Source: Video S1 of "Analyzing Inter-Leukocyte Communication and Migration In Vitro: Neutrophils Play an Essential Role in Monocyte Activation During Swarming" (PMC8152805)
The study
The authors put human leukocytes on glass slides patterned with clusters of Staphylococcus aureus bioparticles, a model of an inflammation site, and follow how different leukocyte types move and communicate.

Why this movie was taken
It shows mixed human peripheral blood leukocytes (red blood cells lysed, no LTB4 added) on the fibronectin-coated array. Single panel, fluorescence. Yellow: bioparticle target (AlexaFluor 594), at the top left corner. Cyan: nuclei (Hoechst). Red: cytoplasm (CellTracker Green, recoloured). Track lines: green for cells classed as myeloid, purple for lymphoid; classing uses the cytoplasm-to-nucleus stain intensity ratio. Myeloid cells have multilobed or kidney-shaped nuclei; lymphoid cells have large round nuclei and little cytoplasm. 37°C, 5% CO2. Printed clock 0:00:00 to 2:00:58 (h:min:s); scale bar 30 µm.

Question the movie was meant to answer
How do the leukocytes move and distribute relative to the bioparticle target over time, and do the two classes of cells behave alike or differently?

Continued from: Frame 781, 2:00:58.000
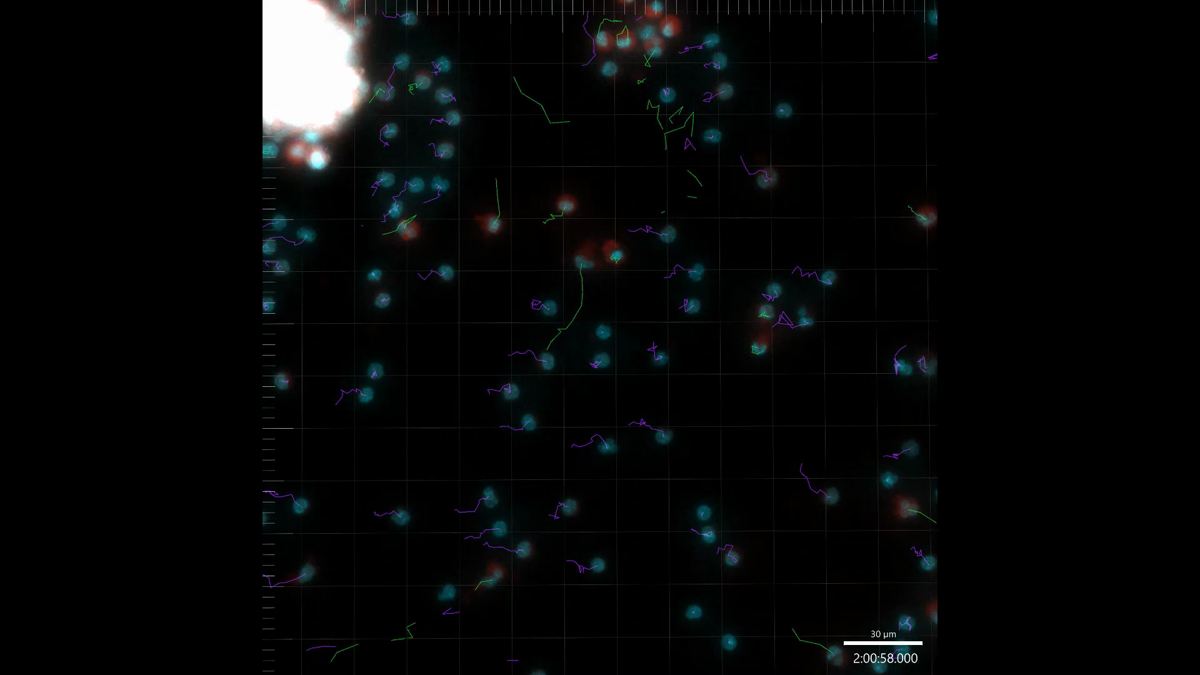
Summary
Neutrophil-rich myeloid cells turned a fixed patch of *S. aureus* bioparticles into a swarm, while lymphoid cells mostly stayed scattered. At 0:00 both classes were round and dispersed, and for about 12 minutes they wandered without a target bias. By 0:14 some myeloid cells had polarised and the first touched the particles. Recruitment then spread outward: myeloid cells within about 110 µm moved inward from about 0:17, those in mid-field from about 0:21–0:26, and the farthest, which had been moving outward, briefly from about 0:30. A real cluster formed by 0:23, and by 0:29 lobed nuclei and CellTracker-stained cytoplasm covered the visible target. Until 0:49 cells came from mid-field and beyond, often at 9–13 µm/min with cytoplasm leading. In other work, early-arriving neutrophils release LTB4, which widens the radius of attraction (PMC9038224), and swarming on patterned *S. aureus* particles depends on it (PMC10777075); that relay probably operated here, but the movie does not show the signal. By 1:04 myeloid cells outside the cluster had fallen from about 80 to about 15, and influx slowed. Until 2:01 the core mainly consolidated, while remaining myeloid cells crawled, turned away, or joined clumps elsewhere.

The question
The movie answers the question clearly in broad terms: the classes behave differently. Myeloid cells accumulate on the target (compare 0:00, 0:14 and 0:29) and thin out across the field by 1:04, whereas round, cytoplasm-poor lymphoid cells remain dispersed, mostly with short tracks, through 2:01. At 0:20–0:23 nearby myeloid cells averaged nearly 7 µm/min inward, against 1–2 µm/min for lymphoid cells there. Because lymphoid cells stayed while neighbouring myeloid cells advanced, flow cannot explain the swarm, although weak drift probably moved many lymphoid cells late.

The answer is partial on detail. Class labels near the glowing core are unreliable, saturation hides cell numbers and phagocytosis, only part of the target is in view, the myeloid class mixes neutrophils with monocytes, and this is one field without a particle-free control.

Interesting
First, myeloid cells away from the target repeatedly clumped, travelled together and split; from 0:12 to 0:26 the farthest ones moved outward, and at 1:04 a trio sat stalled about 125 µm out. Local attractant or integrin adhesion could compete with the target, another particle cluster out of view could attract cells, or some may be monocytes, which the study's companion movie describes as not homing on their own. The behaviour is clear, its cause uncertain; a wider field, CD14 and CD66b labels, and blocking the LTB4 receptor BLT1 or β2 integrins would separate these.

Second, late myeloid cells kept their speed but lost direction, and one crawled away from the swarm's edge around 1:40. Receptor desensitisation or a fading gradient could limit swarm growth; in mice GRK2 desensitises the LTB4 receptor and CXCR2 to stop swarming cells (PMC9038224). I am moderately sure of the behaviour, since identity near the core is uncertain. GRK2 inhibition, or fresh attractant added late, would test it.

Third, some round, cytoplasm-poor cells moved with myeloid cells: one trailed a migrating myeloid cell by one cell diameter for about 75 µm before 1:04, and another stopped when its myeloid companion turned away. Those within 100 µm of the target centre rose from about 7 to 17 over two hours, although more of them were detected everywhere. Lymphocytes could be towed or pushed inward, weakly attracted, or simply easier to see. Towing in the clearest case is likely; how much it explains is not. CD3, CD19 and CD66b labelling, with lymphocytes alone beside particles or in neutrophil-conditioned medium, would help.

